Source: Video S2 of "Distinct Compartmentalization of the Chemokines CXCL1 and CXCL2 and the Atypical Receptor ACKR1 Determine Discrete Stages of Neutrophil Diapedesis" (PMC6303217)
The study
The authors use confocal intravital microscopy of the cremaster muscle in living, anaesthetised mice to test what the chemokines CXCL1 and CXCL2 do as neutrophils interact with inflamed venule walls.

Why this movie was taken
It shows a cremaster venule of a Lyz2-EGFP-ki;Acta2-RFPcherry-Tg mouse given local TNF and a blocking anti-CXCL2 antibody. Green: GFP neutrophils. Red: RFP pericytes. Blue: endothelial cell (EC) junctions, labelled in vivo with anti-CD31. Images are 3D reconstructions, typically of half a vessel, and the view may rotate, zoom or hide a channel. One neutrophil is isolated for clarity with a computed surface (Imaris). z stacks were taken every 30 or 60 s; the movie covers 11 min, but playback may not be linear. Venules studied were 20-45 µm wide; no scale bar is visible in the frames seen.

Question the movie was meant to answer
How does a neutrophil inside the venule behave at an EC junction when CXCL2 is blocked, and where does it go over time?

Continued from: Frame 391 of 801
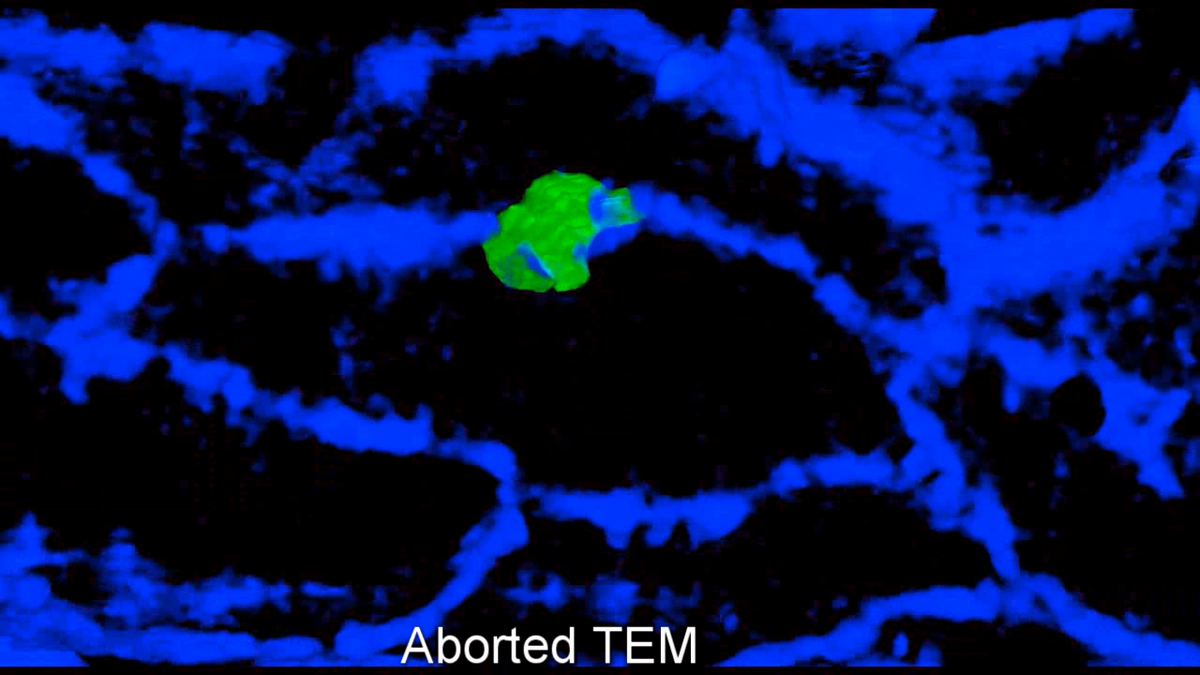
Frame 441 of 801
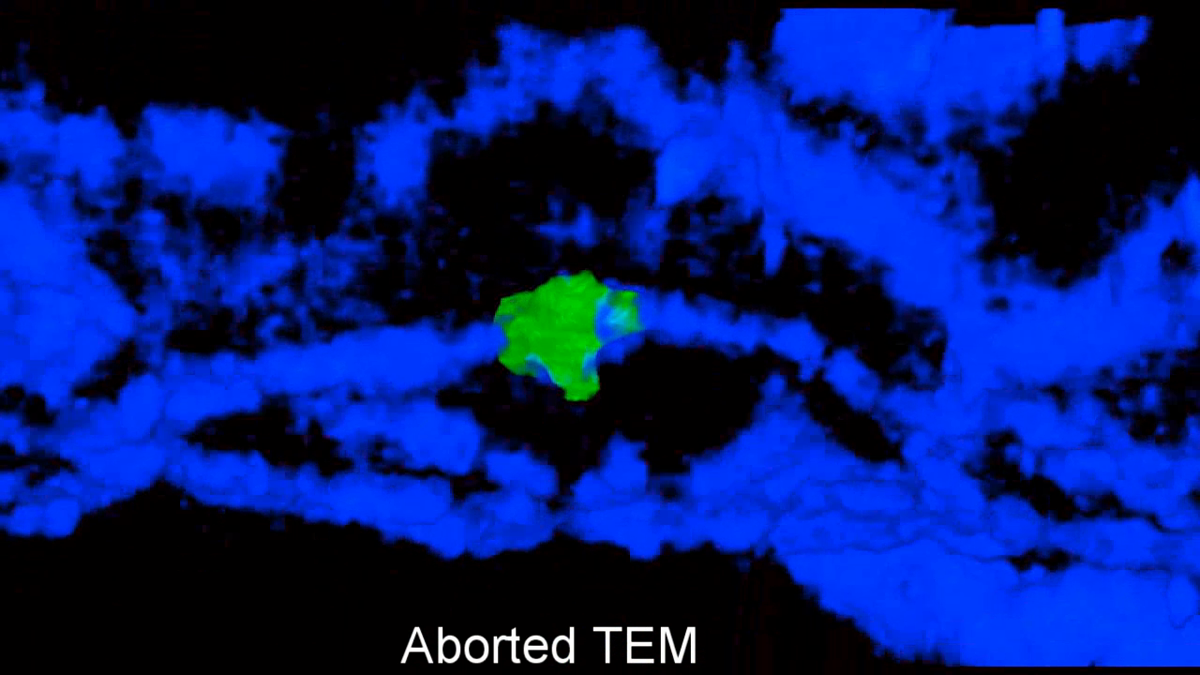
The neutrophil neither advances nor withdraws. It stays lodged in the same endothelial border while the view swings to the mirror of the earlier luminal view, holds there and tilts back. When the earlier angle returns, the cell shows the same outline and side lobe as before, so this is still one held time point and says nothing about how long the cell stays there under CXCL2 blockade.

The held outer view does refine the anatomy. The rounded rear comes fully into sight to one side of the border, over one endothelial cell, and the CD31 sliver lies between it and the front. As the view tilts back, the rear disappears behind the front, which faces us as a broad sheet lying across the border. The two lobes seen earlier from the lumen, on opposite sides of the junction, are therefore probably the margins of one front spread beneath the endothelial edge. The small side lobe lies in line with the junction with a CD31 strand crossing it, so the tip of the front may still be partly held in the cleft. With a bulky rear outside and a broad front inside, the crossing is only partial.

The pore-like gap farther along the wall belongs to the same held time point, so its unchanged shape cannot show whether it reseals.

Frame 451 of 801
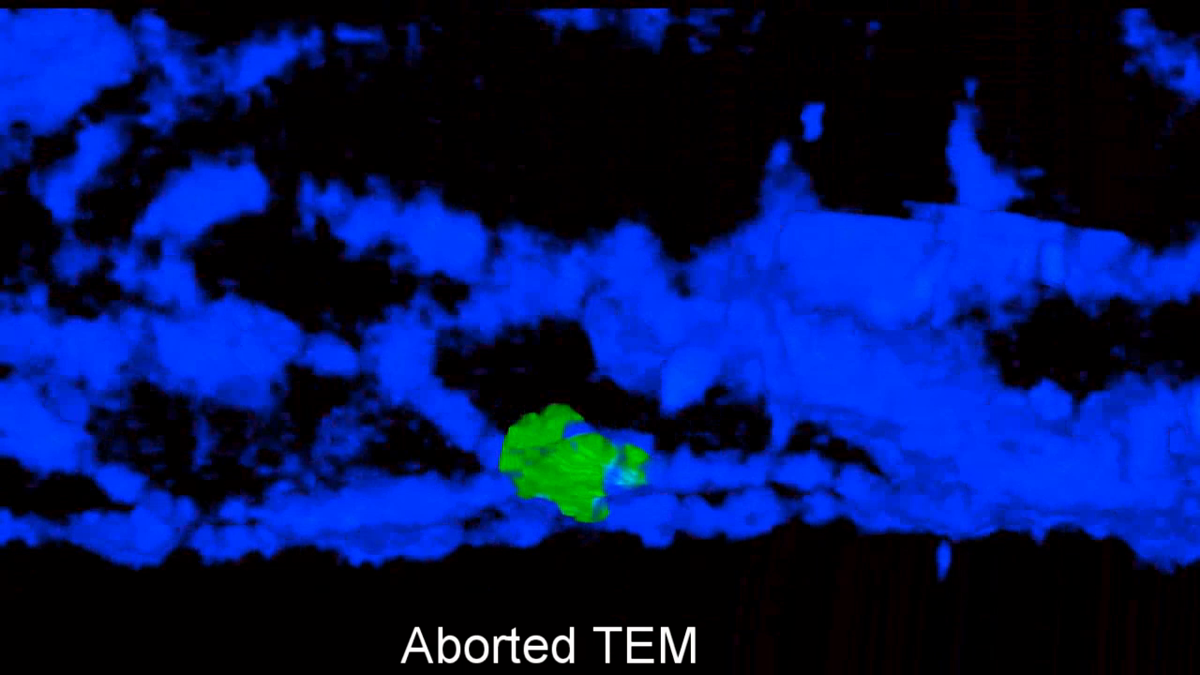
The neutrophil is still held partway through the junction, with no visible advance or retreat. Its side lobe and lower projection keep their shape as the wall tilts towards edge-on, so this remains one held time point and gives no measure of how long the cell dwells there under CXCL2 blockade.

The tilt does bring the hidden rear of the cell back into view. A rounded part of the neutrophil emerges beyond the main mass, and a wedge of CD31 signal now lies between the two. That is the arrangement expected if the endothelial margin grips the cell as a collar, with the rear probably still in the lumen and the front probably beneath the endothelium. The two parts stay joined beside the wedge, so this still looks like one cell. Because the rear is still bulky, most of the cell has probably not yet passed through, leaving withdrawal possible, though none has occurred.

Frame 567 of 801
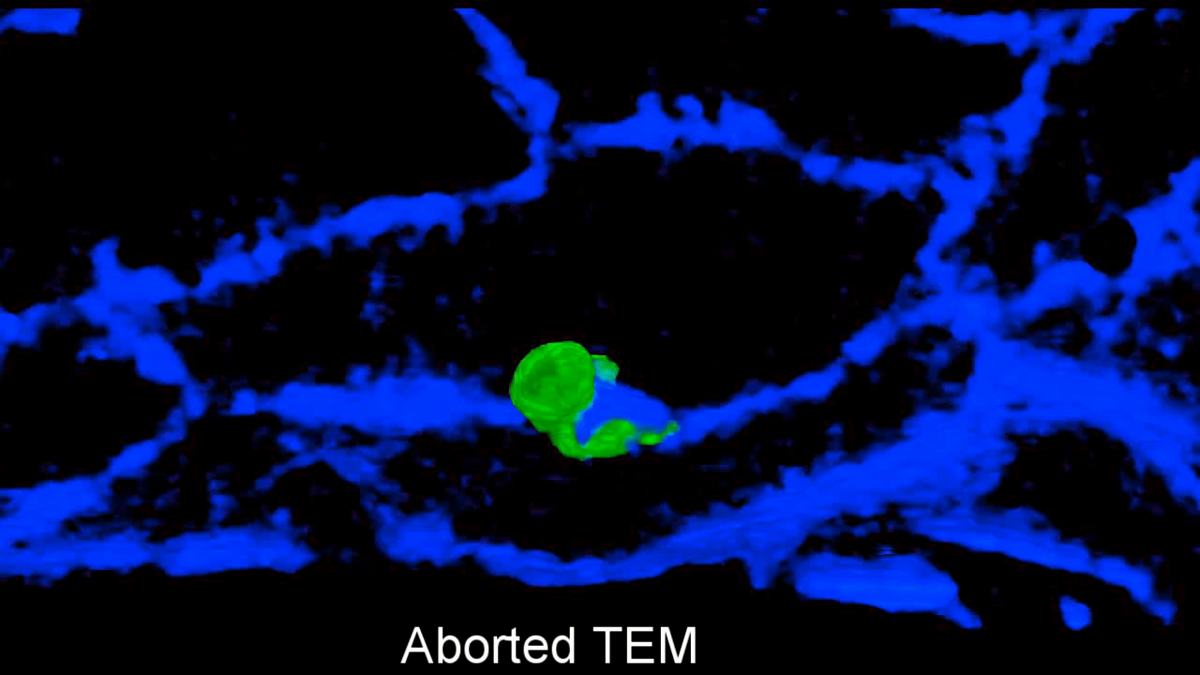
The neutrophil has opened a local gap in the endothelial border and still occupies it, with no visible advance or withdrawal. When the view returns to the luminal side and the cell is briefly hidden from display, the CD31 line is interrupted exactly where its rounded body sat, at a site the authors label the entry pore. The cell then reappears unchanged because the same time point is still on show, so nothing here measures how long the pore stays open.

The pore is only about half as wide as the rounded body, which fits a bulky rear still outside a tight opening. One edge is a hooked flap of CD31, with neutrophil lobes on both sides, so the front probably spread beneath it. The neutrophil may have pushed the junction into this shape, or the endothelial cell may have offered the flap: in other endothelium, neutrophils prefer to cross by crawling under CD31-bearing protrusions that one cell extends at the junction (PMC8437435). Poor labelling could also leave a gap, but this flap fits the cell's contours closely.

With CXCL2 blocked, pore opening is therefore still possible; whether the cell can complete passage remains unanswered.

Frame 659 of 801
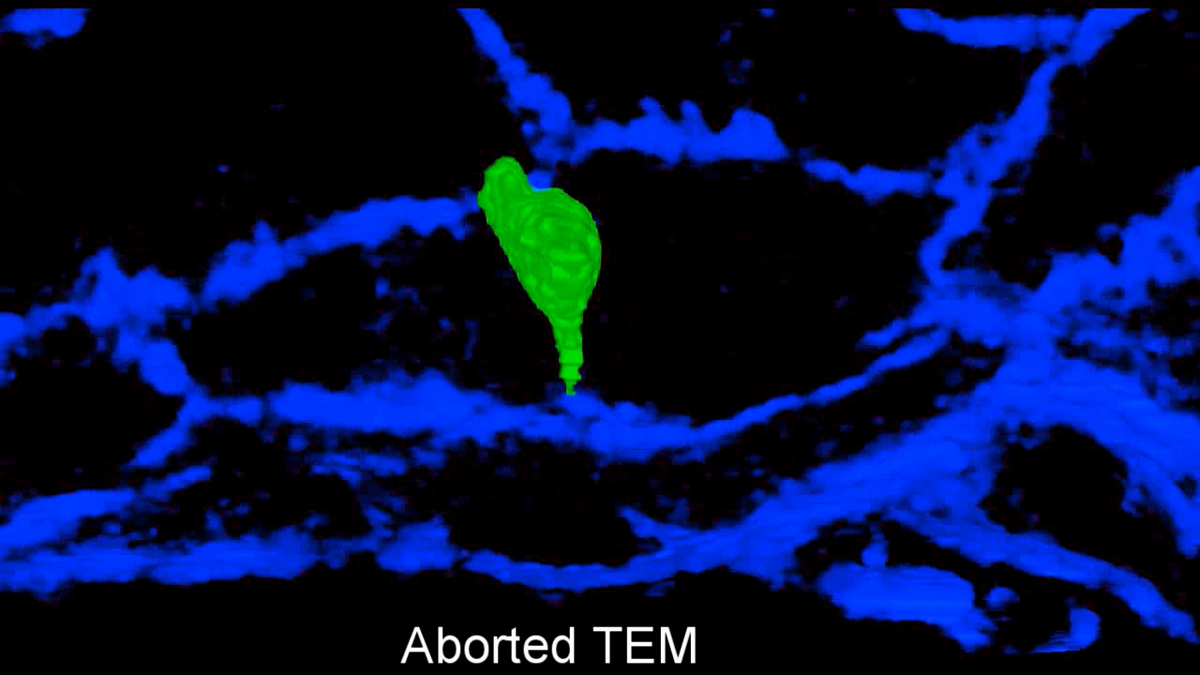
The neutrophil now abandons its crossing and backs out into the lumen. The front beneath the CD31 flap first spreads, its visible area growing by roughly a quarter to a half, so it was still active. In the next two stacks it shrinks and disappears while the rounded body swells, as expected if cell contents flow back through the pore. The body then lifts off the border, elongates and crosses the neighbouring endothelial cell, moving about one cell diameter between two stacks until its leading tip touches the opposite border. Twelve distinct stacks in 11 min imply about one minute each, so this interval covers roughly six minutes and the front collapses in about two.

The rear stays tethered to the old entry site by a thin tail, with a trace of GFP briefly within the junction. This is probably a stretched uropod still held by adhesion. CD31 signal becomes nearly continuous where the pore was, so the endothelium has probably resealed behind the cell. Over the same stacks the second pore, farther along the wall, narrows to a small notch, so the junction there is closing too.

With CXCL2 blocked, this cell can therefore open a junction but does not complete passage. Loss of a junctional CXCL2 cue that normally holds CXCR2-bearing neutrophils to a forward course could explain the reversal, but one cell cannot prove it.

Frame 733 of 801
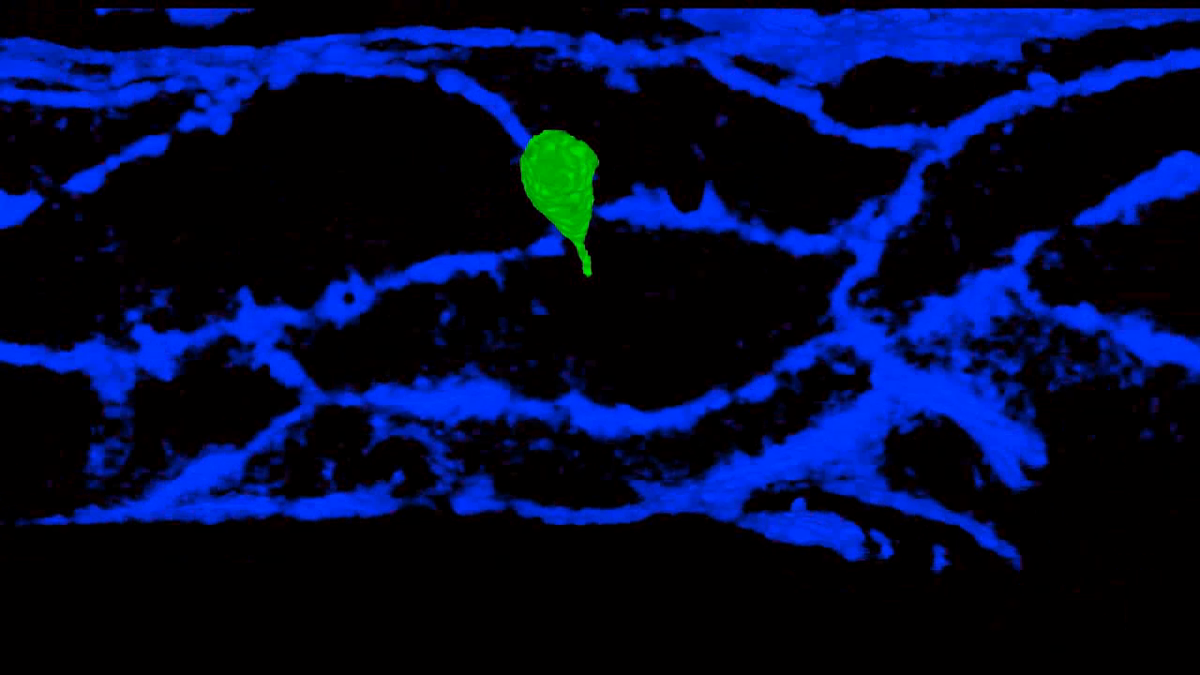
The neutrophil has freed itself from the failed crossing site and crawls away along what is probably the luminal surface. Its body moves onto the opposite border of the endothelial cell while a thin, beaded tail still stretches back almost to the old entry site. The tail then loses that contact and is drawn in: the cell lengthens with a blunt rear, then rounds up around a short trailing stub. These changes fill three successive stacks, about three minutes. This sequence supports a tethered uropod, probably released as rear integrins let go and myosin contracts the back.

The cell now straddles a corner where several endothelial borders meet, a kind of site reported as preferred for leukocyte crossing in other blood endothelium (PMC11294460). No CD31 visibly overlies it and no lobe appears beyond the border, so there is no sign of a second breach. CD31 stays essentially continuous at the former pore, strengthening the case for resealing. The second pore farther along the wall is now filled with CD31 as well, though the cell that occupied it is hidden, so its fate is unknown. A small round hole appears in the CD31 band on another nearby border, possibly a new opening or only uneven label.

With CXCL2 blocked, this neutrophil therefore remains motile and adherent, so its failure looks like lost commitment to passage rather than lost movement. It last appears held while the view widens.

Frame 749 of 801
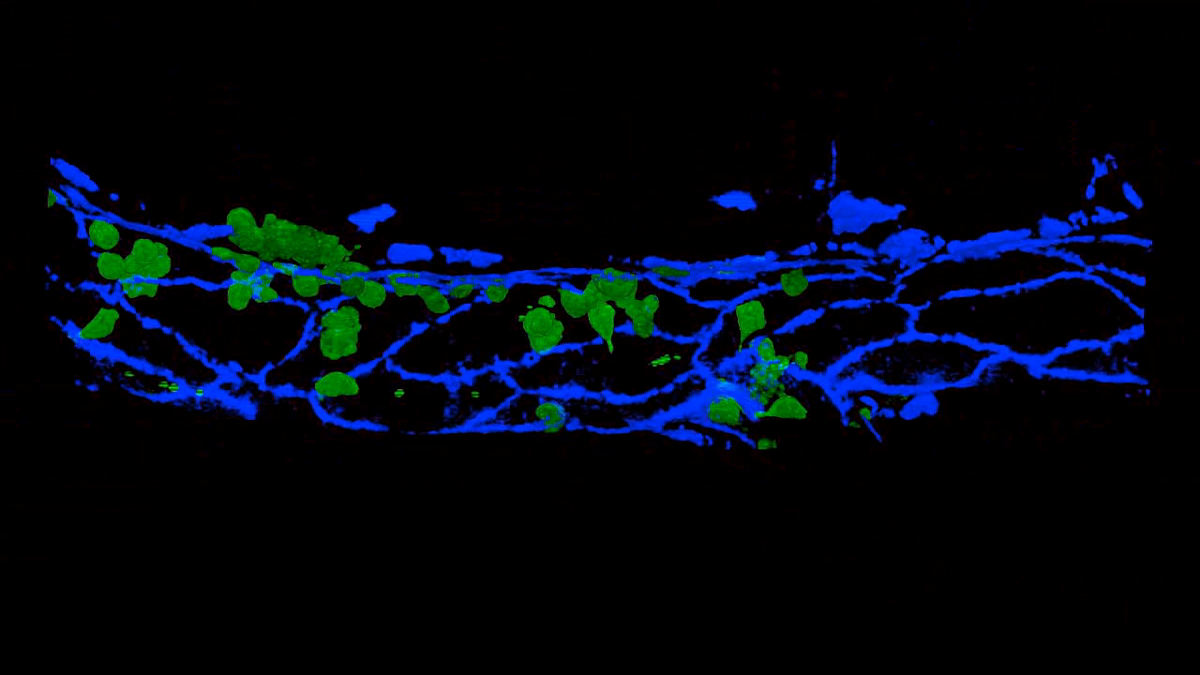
The isolated neutrophil does not visibly move or change shape. It keeps its rounded body and short trailing stub at the same corner between endothelial cells while the view widens, so there is still no sign of a second crossing attempt.

Restoring the other neutrophils to the display shows that this cell has retreated into a crowded vessel. Some two dozen or more GFP cells remain along the wall, several beside it, so CXCL2 blockade has not cleared neutrophils by this stage. They gather in clusters and leave one long stretch of endothelium almost bare, perhaps because adhesion molecules or remaining chemokines are patchy. Near a CD31-dense site, another neutrophil is pear-shaped with a thin tail, probably a polarised crawling cell. Clumped GFP overlain by CD31 lies there too, close to where the second neutrophil had held a pore that has since filled in. That cell may now be partly beneath the endothelium, but it was hidden in between, so its path cannot be traced and the clump could belong to others.

Small striped GFP marks are possibly cells sweeping past in the blood during scanning. How many neighbours also reversed cannot be judged here.

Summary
TNF-inflamed venules capture neutrophils, which crawl to endothelial junctions, squeeze through and normally continue past the pericytes. With CXCL2 blocked, many neutrophils still line the wall (frames 63 and 749), and a second one is straddling a junctional gap at the start (about 199–209). The isolated cell sits on a border between two endothelial cells (247–253), then extends lobes on both sides of the CD31 signal (by 343). Rotating views of one held time point (about 309–585) show a rounded luminal rear and a broad front probably beneath the endothelial edge, joined through a local pore about half as wide as the body. Between 567 and 659 the front spreads further, then collapses over two stacks as the luminal body swells and crawls off, trailing a thin tail. CD31 becomes nearly continuous at the old pore, and the second gap also closes. By 733 the tail has come free and been drawn in, and the cell rests at a junction corner. Actin and integrins probably drive the advance and myosin the recoil, but none was imaged. The movie holds twelve distinct stacks; over 11 minutes this implies about one minute each, so entry, the front's collapse and the crawl away each take only a few minutes.

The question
With CXCL2 blocked, this neutrophil attaches at a junction, opens it and pushes part of itself through, but then withdraws and crawls away along the probable luminal surface to another junction corner. The movie answers the behavioural question fairly clearly for this one cell: frames 289–567 show partial entry, 587–659 withdrawal, and 659–733 departure. In the companion control-antibody movie, a neutrophil reaches a similar half-through stage, then slips wholly beneath the CD31 layer and rests against the pericytes, so the reversal here is not simply how crossing looks. CXCL2's role is only partly answered: this compares one cell with one cell, neighbours are not followed, and sidedness is inferred from rotated views without a basement membrane label. Loss of a junctional CXCL2 cue that sustains forward passage fits, but is not proven.

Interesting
1. The neutrophil's front spreads just before it withdraws: its visible area grows by roughly a quarter to a half in one stack, then is gone two stacks later (587–615). The front may remain protrusive while directional commitment fails, rather than simply stalling. Confidence is low to moderate, from one rendered cell. Faster imaging of actin and myosin reporters with CXCL2 or CXCR2 blocked could test this.

2. A thin, beaded tail stays anchored near the entry site after the body leaves, with a trace of GFP briefly in the junction (645–685). Uropod adhesion may outlast loss of commitment, or the cell may shed membrane there. The tail is clear; its cause is uncertain. Membrane labelling and β2-integrin blockade could separate these.

3. CD31 becomes nearly continuous at the pore within a few stacks of withdrawal, and the second neutrophil's gap narrows from 587 and is filled by about 673. Endothelium may reseal without completed passage, limiting leak. Confidence is moderate, since CD31 may return before the barrier closes and the second cell's fate is hidden. VE-cadherin labelling with a circulating dextran tracer would show whether aborted crossings leak.

